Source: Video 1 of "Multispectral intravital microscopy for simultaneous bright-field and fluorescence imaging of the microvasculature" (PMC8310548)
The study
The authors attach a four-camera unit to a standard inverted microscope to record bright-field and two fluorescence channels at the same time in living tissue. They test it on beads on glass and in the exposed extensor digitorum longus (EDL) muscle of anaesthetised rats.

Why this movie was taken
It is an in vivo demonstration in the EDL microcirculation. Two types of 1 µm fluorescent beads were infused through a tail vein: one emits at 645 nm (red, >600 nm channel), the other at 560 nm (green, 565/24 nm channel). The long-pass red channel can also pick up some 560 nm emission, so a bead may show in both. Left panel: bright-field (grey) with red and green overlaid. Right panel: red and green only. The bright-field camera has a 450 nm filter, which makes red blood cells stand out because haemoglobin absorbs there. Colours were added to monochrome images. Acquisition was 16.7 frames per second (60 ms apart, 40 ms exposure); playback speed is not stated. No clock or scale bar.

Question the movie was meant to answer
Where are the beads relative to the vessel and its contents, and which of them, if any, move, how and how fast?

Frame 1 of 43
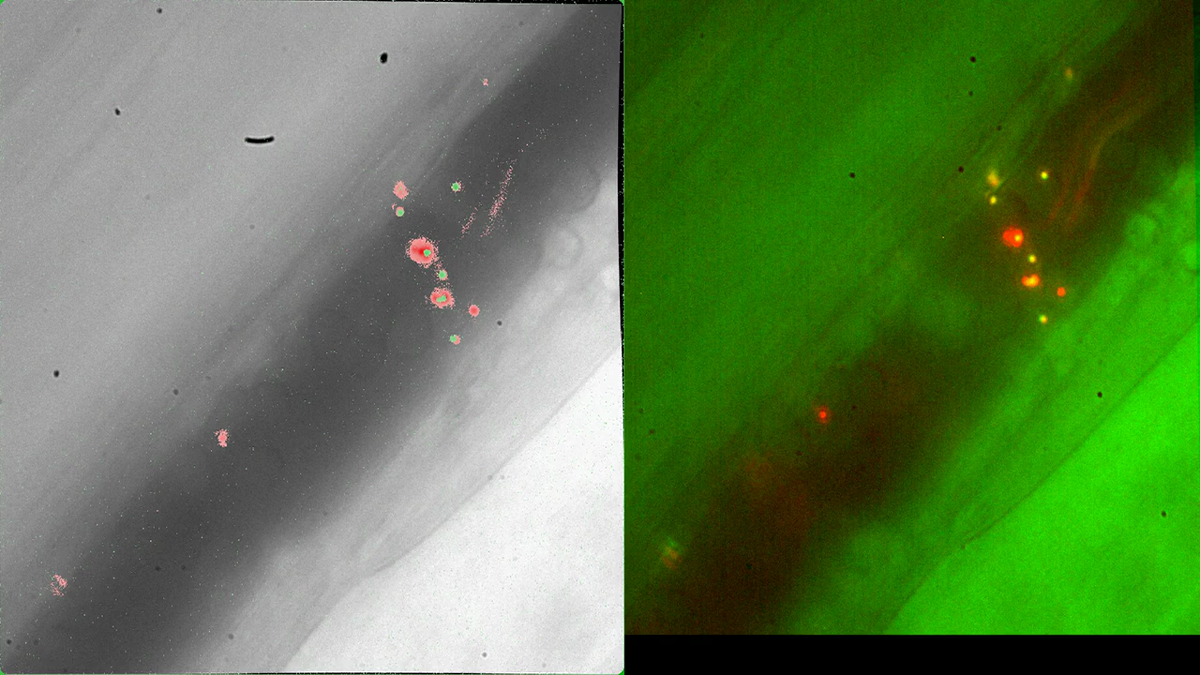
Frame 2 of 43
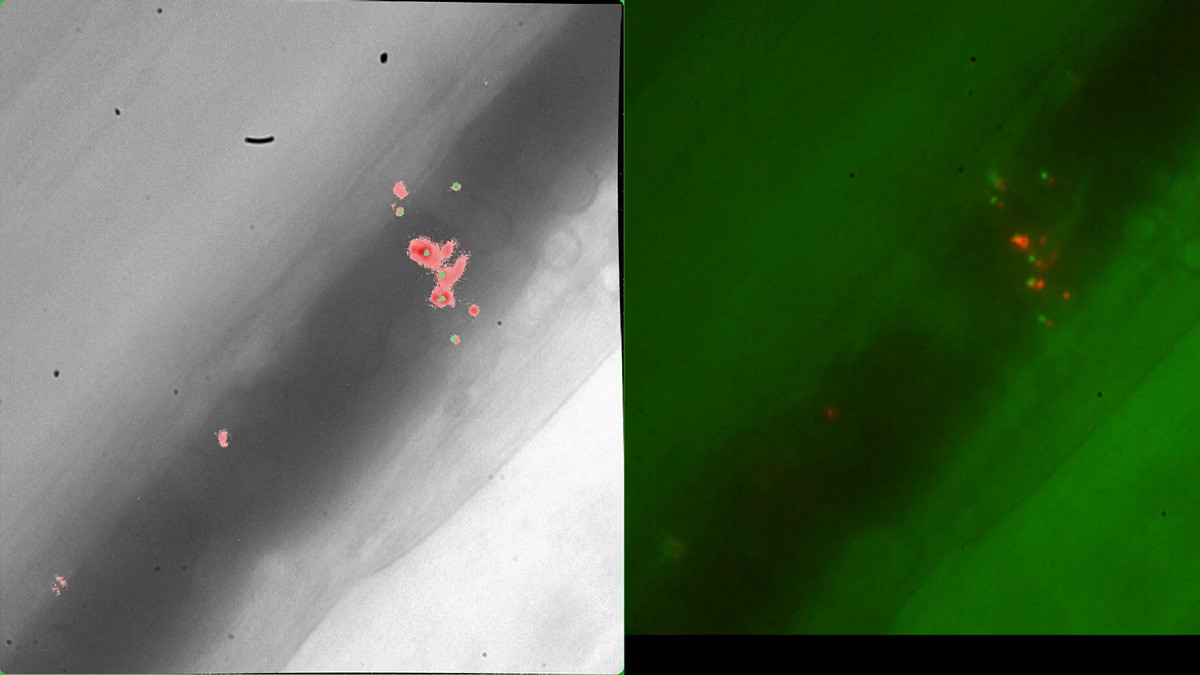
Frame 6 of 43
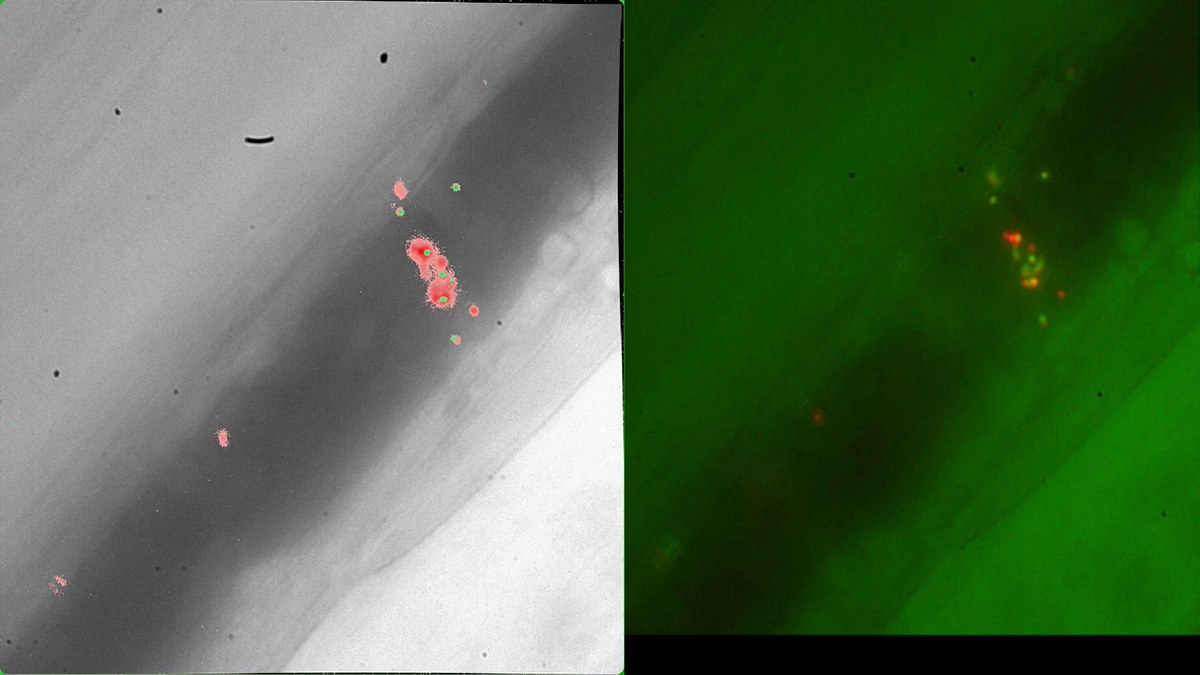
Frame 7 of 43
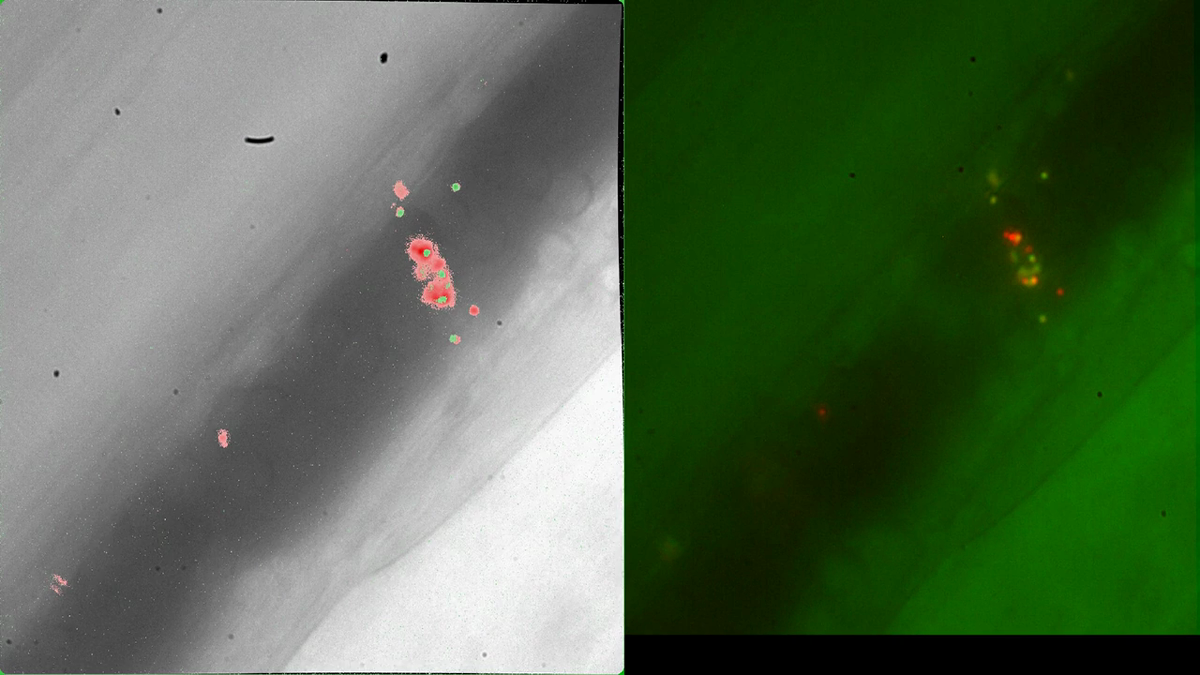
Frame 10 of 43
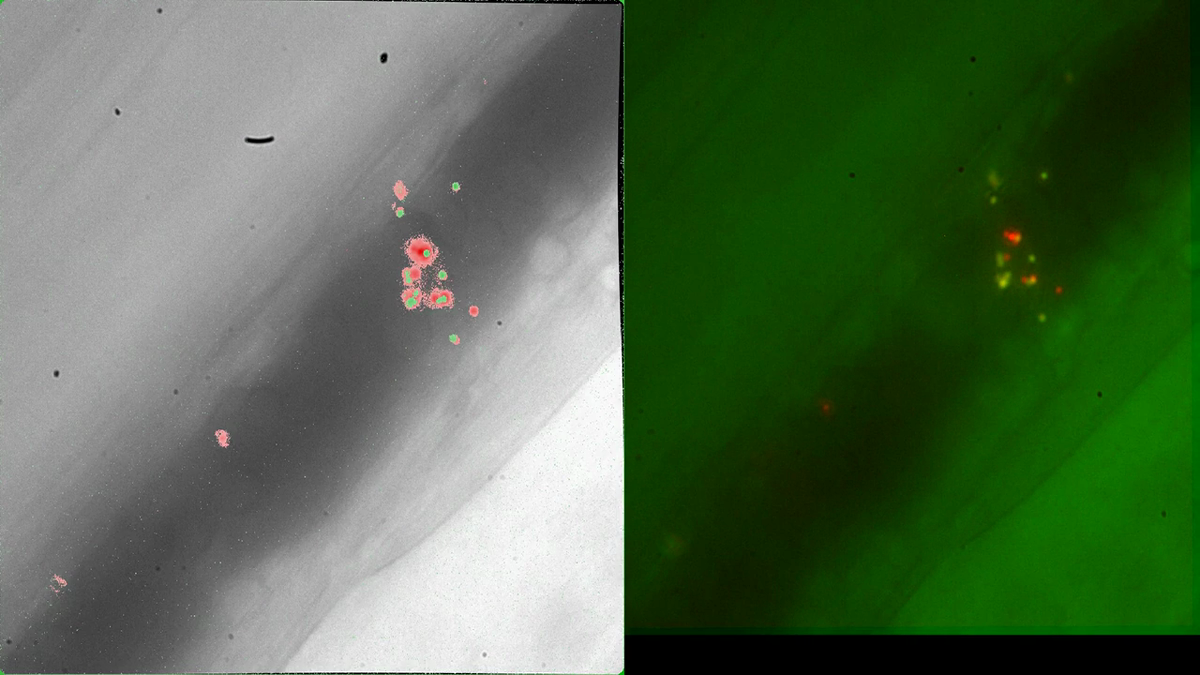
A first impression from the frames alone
Beads with both spectral signatures travel as one cohesive, leukocyte-sized cargo with stop-and-go motion. Seen: several 560 nm signals and a signal visible only above 600 nm keep their spacing through creep, pause (about frames 12-15), surge (16-20), creep (20-39) and a second surge (40-43). The group is about as wide as one pale round cell and creeps at a similar pace, while the held beads stay fixed. Known: 1 µm particles can be bound or taken up by leukocytes, and rolling leukocytes move jerkily. Inference: a bead-bearing leukocyte touching the endothelium is the likeliest carrier. A bead or platelet aggregate remains possible, because no carrier outline is clearly seen. If both bead types are present, the carrier either collected beads more than once or met a mixed clump.

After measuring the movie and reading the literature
Beads of both colours travel as one cargo
In one movie, one group of red and green beads moves jerkily along a rat muscle vessel as a single rigid cargo, which the authors already describe as a white blood cell carrying both bead types, although the cell itself is not visible around the beads.

The decisive test of what carries these beads, a leukocyte label, cannot be run here. A search for a cell outline found none, but the bead overlay hides the place where it would be. A third test, added on review, came out against strict rolling. So the observation is confirmed, while the named carrier is only partly supported.

What is seen concerns one group in one movie. It creeps past fixed beads, slows in frames 12-16 (about 6 µm/s), surges in 17-20 (mean 62, peak 99), creeps at 12 µm/s through 21-39, and surges again to about 94 µm/s. Speeds depend on a scale read from Figure 5. The apparent stop at frame 41 is a repeated frame.

The group behaves as one cargo. Inside each channel its spots keep their distances to 6-8% during frames 20-39, though the red spot closes from about 20 to 15.5 px at the end. Distances taken across channels vary by 15-21%, which argues against rigidity, but the red and green images are offset from each other by several pixels. A four-point fit over frames 20-38 leaves 3.07 px if the pattern only translates and 1.09 px if it also turns as a rigid body. Two of those points are ends of one blob, so they are not fully independent.

Turning is modest: about 40° over a travel for which rolling without slip needs 147-205°. Synthetic no-slip rolling on either the floor or the side wall gives much larger residuals than observed. Out-of-plane turning is poorly recovered by this fit, so a larger hidden rotation is not fully excluded. The simplest reading is a body that mostly slides or translates in the creep and turns partly.

A leukocyte carrying both bead types remains likeliest (about 75%): cell-sized spacing, slow creep, stop-and-go motion and the authors' own identification. A bead-platelet clump would also be rigid and could also turn partly (about 20%). Both bead types are very probably present, because the 645 nm beads do not leak into the 560 nm channel on glass. Whether beads are bound or swallowed, and how both types were acquired, is untested.

The paper already reports this: its Results and Figure 5 describe the same group as a rolling leukocyte carrying both kinds of bead at 12-36 µm/s. The nearest other work opened is rotation tracking of rolling cells in vitro (PMC5349612). What remains is a surge speed above the published range and a partial-turning measurement on one object. That is a minor note, not a discovery.

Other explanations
1. Bead or platelet-bead aggregate moving along the wall (about 20%). For: no outline or label; rigid motion and partial turning fit a clump equally well; the infusate was not inspected for mixed clumps in any material I opened. Against: the spots are separated by about 20 px (3 µm), as if by a hidden body, though platelets could fill that gap; leukocytes are reported rolling in this tissue.

2. Independent beads moving together in flow (under 3%). Against: rigid fit to 1.09 px over frames 20-38. The fit covers the creep only; the first surge is judged from spots still grouped afterwards.

3. Registration or frame artefact causing the motion (under 1%). Against: held beads stay fixed to about a pixel. Real artefacts remain: red-channel jumps of about 7 px at frames 2 and 28, a duplicated frame, and red-green offsets of up to about 8 px in the group.

4. Bleed-through mimicking two bead types (under 5%). Against: 645 nm beads are absent from the 560 nm channel on glass, and the red-only spot has no green partner.

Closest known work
PMC8310548 (source, opened): nearest. Same event, same movie, same interpretation. Left over: surge speeds above its stated range and the amount of turning.

PMC5349612 (opened, passages): HL-60 cells rolling on P-selectin in vitro, rotation tracked from internal spots, with transient detachment and reattachment. Same: rotation markers and uneven rolling. Differs: in vitro, no carried beads.

PMC10144907 (opened, passages): injected polystyrene particles in inflamed mouse mesentery, collision with or uptake by neutrophils invoked. Differs: population effects, no single bead-bearing cell tracked.

PMC5217161 (opened, passages): ligand-coated 500 nm particles rolling by themselves in mesenteric veins. Differs: no leukocyte carrier in the passages read.

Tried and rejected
- Outline search in bright-field: detects a visible pale disc, blocked by overlay around the group; inconclusive. 
- Distances mixing channels: CV 15-21%, against rigidity; attributed to red-green offset (drift of offset seen) and replaced by within-channel values, CV 6-8%. 
- My earlier reading that turning supports rolling: weakened. Synthetic no-slip rolling gives a translation-only residual of 6.3-9.4 px against 3.07 px observed; synthetic 30%-slip-limited side-wall turning gives 3.57 px and 57°. 
- The 3D fit: underestimates synthetic floor rolling (109° net recovered; 7° for the 0.3 case), and its path length is noise-driven (34-57° with no rotation), so out-of-plane turning is poorly measured and I do not use the path value. 
- Red centroid at frames 2-8: contaminated by held beads.

